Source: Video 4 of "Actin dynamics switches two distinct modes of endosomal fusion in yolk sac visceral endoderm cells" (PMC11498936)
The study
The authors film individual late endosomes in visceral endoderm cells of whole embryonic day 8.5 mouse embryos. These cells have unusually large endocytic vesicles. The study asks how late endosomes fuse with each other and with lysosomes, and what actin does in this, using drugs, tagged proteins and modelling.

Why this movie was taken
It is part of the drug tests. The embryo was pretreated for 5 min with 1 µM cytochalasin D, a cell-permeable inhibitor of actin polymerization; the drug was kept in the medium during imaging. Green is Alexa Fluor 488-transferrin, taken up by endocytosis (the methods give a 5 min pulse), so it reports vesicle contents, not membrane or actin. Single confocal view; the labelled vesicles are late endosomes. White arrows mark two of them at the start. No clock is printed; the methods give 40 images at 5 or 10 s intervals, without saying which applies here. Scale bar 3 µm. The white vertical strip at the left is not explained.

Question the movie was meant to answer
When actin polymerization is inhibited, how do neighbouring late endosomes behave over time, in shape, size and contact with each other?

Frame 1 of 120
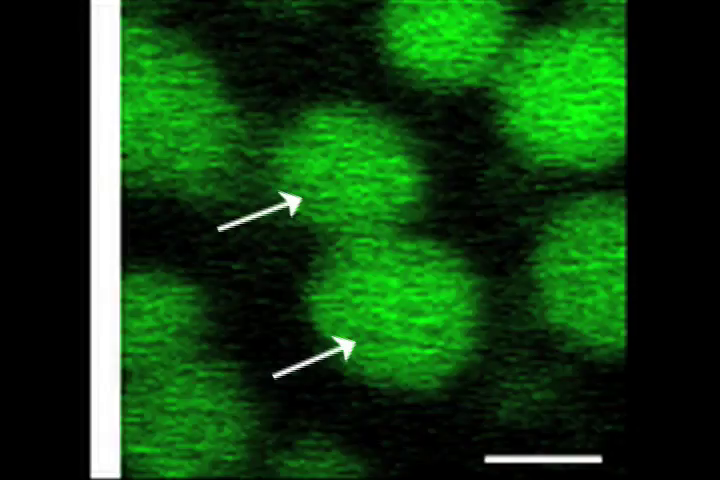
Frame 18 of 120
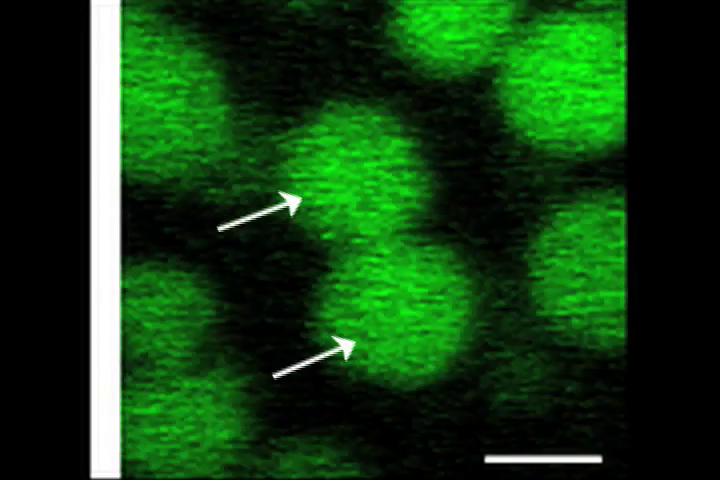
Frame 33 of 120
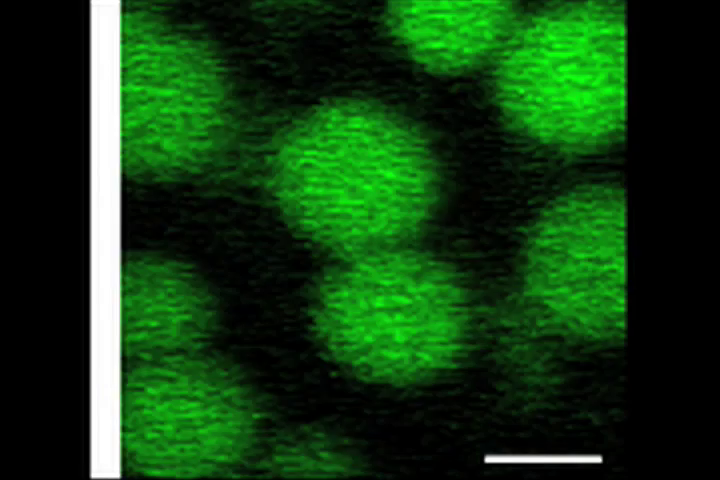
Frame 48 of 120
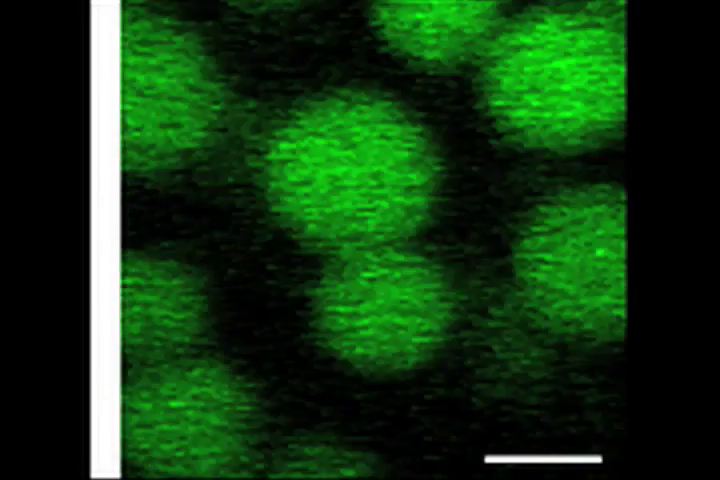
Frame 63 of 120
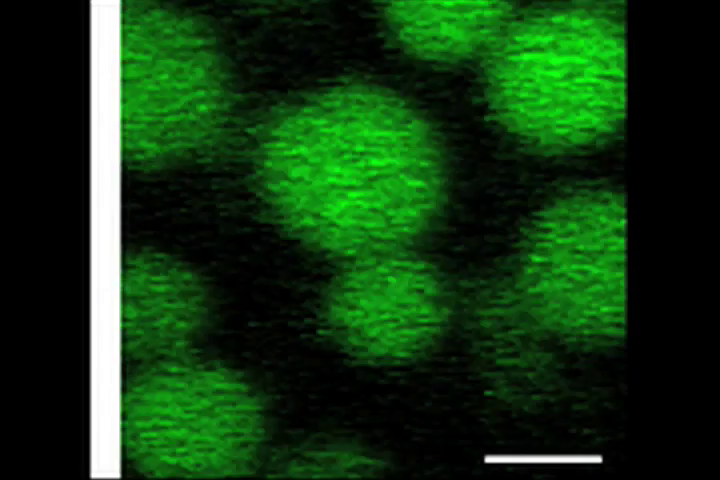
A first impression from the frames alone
The endosome that empties starts as the larger one. Seen: the lower body is larger at frame 1 (about 4.2 against 3.7 µm), the two are near equal around frames 20-27, and the lower body is clearly smaller by frame 48. Established: at equal membrane tension the smaller sphere has higher pressure and should empty into the larger. Inference: a tension or osmotic difference, or an active squeeze on one endosome, set the direction, and curvature could only reinforce it after the crossover. Conserved summed volume suggests the first sizes are close to true diameters, although one section cannot prove it.

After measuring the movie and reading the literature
The larger-looking of two joined endosomes emptied
In one filmed pair of fluid-filled vesicles in a mouse yolk sac cell with actin growth blocked, the vesicle that slowly emptied into its partner looked slightly larger at first, although the study's own model describes the smaller one being absorbed.

The decisive tests could not be run: there is no z-stack, no image from before contact and no tension probe. One control weakens the claim. In video 1, defocus alone swapped the apparent size order of two vesicles by as much as is seen here, with summed volume nearly unchanged.

What is seen is one pair in one movie. Two vesicles joined by a narrow neck become one. The lower, which empties, measures 4.06 µm against 3.63 µm at first; they are equal near frame 23, and it is 3.35 against 4.17 µm by frame 47. Two other measurements give the same order, one with a later crossover. Over the first six images the lower is larger in six of six, by 0.27 ± 0.06 µm. The apparent reversal is therefore real in the section.

Whether it is true in three dimensions is less sure. For it: the lumens are equally bright at first and the upper edge is no more blurred, and of geometries that keep contact and volume only 8-10% make the upper larger. Against it: volume is conserved only roughly, one fit falls from about 57 to 47 µm³, and in the first eight images the upper's gain (0.46 ± 0.50 µm³ per image) is not resolved while the lower loses 0.83 ± 0.24. Later the lower body dims and the gap opens, so it probably leaves the focal plane. I put a donor truly larger or equal at 65-70%.

The cause is untested. At equal tension the smaller sphere should empty into the larger, and the source model describes bridge fusion that way. If the starting order or near-equality is true, curvature alone did not start this flow. Tension, spare membrane, osmotic state and outside pressure remain open. In a different 1 µM cytochalasin D fusion the actin spots stayed static, which does not favour an active actin squeeze but does not exclude one here. Equal brightness also suggests the pore was open before the first image, so the sizes before contact are unknown.

The paper prints this event in Figure 7E, with the lower vesicle visibly larger at 0 s, and does not remark on it in the passages read. Tension-driven emptying is established for exocytosis. The original bridge-fusion papers were not read.

No repeat appeared among 237 touching pairs in five other movies, using a screen that does find this pair; three hits were rejected by eye. None of those movies uses this dose. This is a single, modest, possibly real exception.

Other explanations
1. Upper vesicle really larger, cut off its equator at first: about 20-25%. For: single section; video 1 shows focus alone can swap apparent rank by this much; early upper gain unresolved; summed volume dips. Against: equal brightness, edge widths, tangency and volume budget. Needs a final sphere above about 5.1 µm or lost volume.

2. Tilt or defocus as the whole cause: about 3-5%; a contribution after about image 14-18 is likely. For: lower lumen dims from 181 to about 139, gap opens from -0.22 to +0.29 µm, neighbours change in both directions. Against: near-complete emptying with large upper growth.

3. Lower body empties into an unseen lysosome: about 5%. For: about half the early loss is not seen as upper gain. Against: the upper's eventual growth.

4. Near-equal start, direction set by chance, curvature taking over: about 15%. For: difference is only about 7% of diameter. Against: loss is already under way in images 0-7 (-0.83 ± 0.24), though its slope is too imprecise to show that it is steady.

5. Pixel noise or display artefact for the section-size order: under 2%.

Rivals overlap and do not sum to one.

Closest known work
PMC11498936 (opened in parts) is the nearest: same event and mode, printed in Figure 7E. Left as new: a statement that the larger-looking partner is the donor, with its measured crossover.

PMC5013665 (opened at keywords): actin-dependent plasma membrane tension shrinks fused granules; cytochalasin D or latrunculin slows it. Same: tension can set emptying. Differs: about 300 nm granules fusing to the plasma membrane, and actin loss reduces shrinkage.

PMC10761761 (review, opened at keywords): fusing vesicles shrink or enlarge under tension gradients and osmotic pressure. Same principle; differs in being exocytosis, not two comparable endosomes.

Roberts et al. 1999 and Nicot et al. 2006 (not opened, known through the source paper): bridge fusion of enlarged endosomes or lysosomes; donor size order unchecked and may hold a precedent.

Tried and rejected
First screen without positive control was replaced by one that recovers the main pair. Its three rank-swap hits elsewhere were rejected on viewing, and the video 1 hit became a control against certainty. Neighbours as focus control: changes both ways, but windows are cut by the picture edge and bleaching contributes. Edge width as off-equator test: no difference, low power, late fits failed. Video 5 tailed vesicle: partners far too small to test rank. Claim of a steady loss rate through the crossover: dropped, because early slopes are imprecise and window-dependent. Claim that volume is closely conserved: weakened to approximate, as methods disagree.

